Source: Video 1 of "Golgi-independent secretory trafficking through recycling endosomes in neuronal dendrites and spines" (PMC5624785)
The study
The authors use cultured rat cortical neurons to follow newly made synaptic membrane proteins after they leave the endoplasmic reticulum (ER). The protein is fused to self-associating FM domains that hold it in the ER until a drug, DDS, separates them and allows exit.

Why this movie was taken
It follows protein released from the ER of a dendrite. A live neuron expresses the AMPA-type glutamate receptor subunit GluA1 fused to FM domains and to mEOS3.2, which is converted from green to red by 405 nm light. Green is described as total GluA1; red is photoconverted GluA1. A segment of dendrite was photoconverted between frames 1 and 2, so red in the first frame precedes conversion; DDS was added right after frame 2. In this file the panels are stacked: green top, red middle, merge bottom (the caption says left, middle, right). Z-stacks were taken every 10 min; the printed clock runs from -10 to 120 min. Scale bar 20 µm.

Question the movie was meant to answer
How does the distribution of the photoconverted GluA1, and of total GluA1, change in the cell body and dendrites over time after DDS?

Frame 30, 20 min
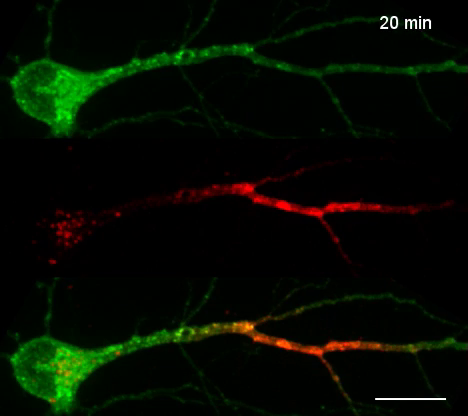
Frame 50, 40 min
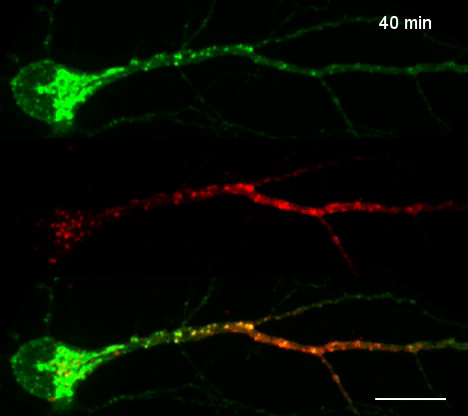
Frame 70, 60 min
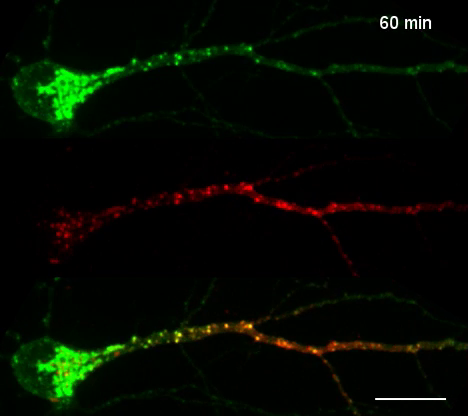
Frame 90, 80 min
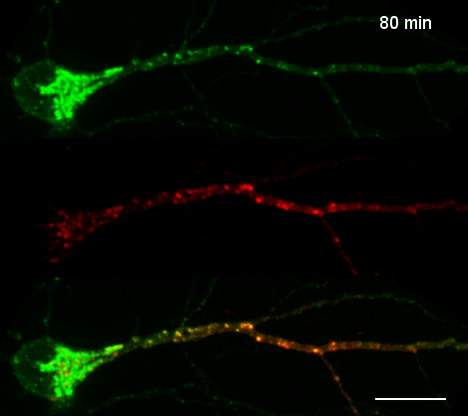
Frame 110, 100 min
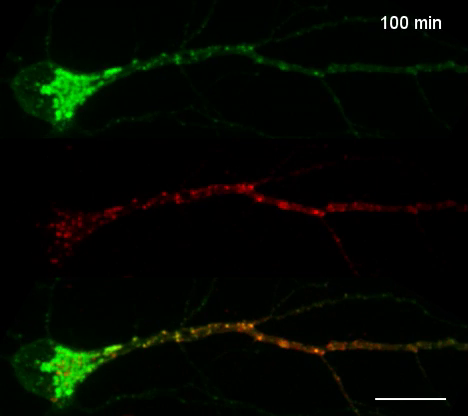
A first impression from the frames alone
Collecting sites keep their place while their load rises and falls out of step. Seen: spots holding marked and unmarked GluA1 stay at the same places for an hour or more. The outer side-branch spot dims at 60 min, is bright again at 70-80, then dims from 90. The spot just beyond the fork is strongest around 70-90, while some spots nearer the soma have already weakened. Known: ER exit sites and intermediate compartments can be long-lived while cargo passes through. Inference: each site fills and empties on its own schedule, perhaps in pulses, rather than relaying one wave of cargo. Sampling every 10 min could hide replacement of one carrier by another, and a varicosity could hold extra ER at a fixed place.

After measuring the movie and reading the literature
Dendrite cargo stops mostly stay put, peaking unevenly
In two nerve cells, receptor protein released inside a dendrite gathers at preferred spots, some of which keep their place for over an hour and peak at somewhat different times, but images every 10 minutes cannot show whether a spot truly empties and refills.

What counts against the finding comes first. Second-scale imaging, a volume marker and single-spot bleaching would be needed to show pulses, and these files contain none. When all green spots are detected separately, only 28-41% of those seen from 0 to 60 min have a match an hour later, though chance is about 14%. Of seven shaft sites followed by position, four stayed within two pixels for 90 min, two crept about 1 µm and one jumped late. Red and green timing of 14 sites do not agree significantly (centroid rho 0.45, p=0.10; half-fall 0.06). The most striking case, the side-branch spot, halves in red at 60 min while green barely changes, and red puncta that existed before conversion vary by a similar amount.

What stands is narrower. GluA1 gathers at preferred places from about 20-30 min. The pattern along the shaft correlates 0.72 with itself an hour later, against a shifted null (30 min) centred on zero, and 0.59 in Video 2. Part of this predates release (about 0.6), because some sites are swellings or ER-rich places. After DDS, contrast rises further at several sites, for example from 0.9 to 2.2 at one.

The places do not peak together. A common course explains 41% of variance in 18 sites here and 30% in 9 sites of Video 2. Strong sites here peak at 40-90 min in green, and their order repeats between interleaved time points (rho 0.63, p=0.017, 14 sites, one cell). The spread is modest, 3.9 min SD of centroids. Green order is unrelated to distance, so one wave is not supported; red arrives later toward the soma, as marked protein spreading from the converted segment should.

Ten-minute changes are shared between colours (rho 0.54, permuted limit 0.23), so they are not pixel noise. They could be cargo change, local movement or replacement of puncta. Most dips I rechecked soften in a wider window or fail in one colour, which favours movement or replacement over pulses.

My account (about 60%) is lasting stations that receive one batch and drain unevenly, with exchange of mobile carriers. That the stations are ERGIC is inferred from the paper's marker data. The paper plots the average rise and fall and mentions stationary puncta; reviews describe long-lived ERGIC stations. The modest new part is unequal timing without distance order, measured in green in two cells and shown repeatable in one.

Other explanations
1. Carriers or small puncta replacing one another at crowded places: about 40% as a substantial contributor, not exclusive of the best account. For: low one-hour recovery of single spots, creep or jump in 3 of 7 sites, mobile GluA1 vesicles in fast imaging, dips that soften in wider windows. Against as whole account: 4 of 7 sites within 2 px.

2. True empty-refill pulses at each site: about 12%. For: shared colour changes, larger at sites than between (fixed window 0.183 vs 0.109) and than early (0.098). Against: of 8 dips rechecked with a wider window and the other colour, most softened or failed in one colour: site 91 at 50 min, green 410/58/247 narrow, 689/318/422 wide; site 161 at 40 min gone in green; site 218 at 50 min absent in red; site 91 at 70 min absent in red; site 40 at 100 min absent with a narrow fixed window. Site 107 at 30 min keeps its dip in both colours and windows, but is a single event.

3. Swellings or ER-rich places: explains much of the side-branch spot (2.8x its flank before DDS) and part of the fixed pattern. Does not explain green contrast rising after DDS, e.g. 0.9 to 2.2 at site 125 and about 1.1 to 2.4 at site 161.

4. Global focus, display or bleaching: under 10% for staggered timing. Sharpness smooth through 40-80 min; far sites do not vary together. Local movement, uneven bleaching or local focus remain possible; the shared colours cannot exclude them.

5. One wave along the dendrite: not supported in green.

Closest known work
Nearest: PMC5624785 (source, passages opened): same movie; average kinetics, ERGIC identity, stationary and mobile puncta. Left as new: per-site persistence and unequal, distance-independent green timing.

PMC4595659 (review, passages opened): ERGIC as long-lived sorting stations linked by mobile short-lived elements (citing Ben-Tekaya 2005), present in dendrites; working dendritic ER exit sites (citing Aridor 2004). Same idea of lasting stations with passing cargo; differs in having no per-site timing of released GluA1. Primary papers not opened.

PMC7726432 (review, passages opened): VSVG seen in dendritic ERGIC and Golgi outposts, then leaving in carriers; activity changes carrier mobility. Different cargo; no site-to-site timing in the passages read.

PMC8494481 (passages opened): exit sites and Golgi bypass; no single-site kinetics in the passages read.

PMC4976911: abstract opening seen only, not opened.

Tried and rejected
- Dip-and-recover counts as pulses (12 flagged in Video 1, 10 in Video 2): not accepted. No matched chance rate was made, and most of 8 rechecked in Video 1 softened in a wider window or failed in one colour.
- Side-branch dip as emptying: not accepted; green 49 to 45 while red halved.
- Global focus loss at 60 min: rejected.
- Repeated frames or compression as source: rejected; changes fall on the 13 acquisition steps and the merge repeats the red values.
- Outward wave in green: rejected. Red trend with distance is expected from spread of the label.
- Red-green agreement of site timing: tried, not significant (0.35, 0.06, 0.45).
- Soma red puncta as steady control: they vary as much as sites, so red-only changes are not trusted.
- All single spots as fixed: not upheld.

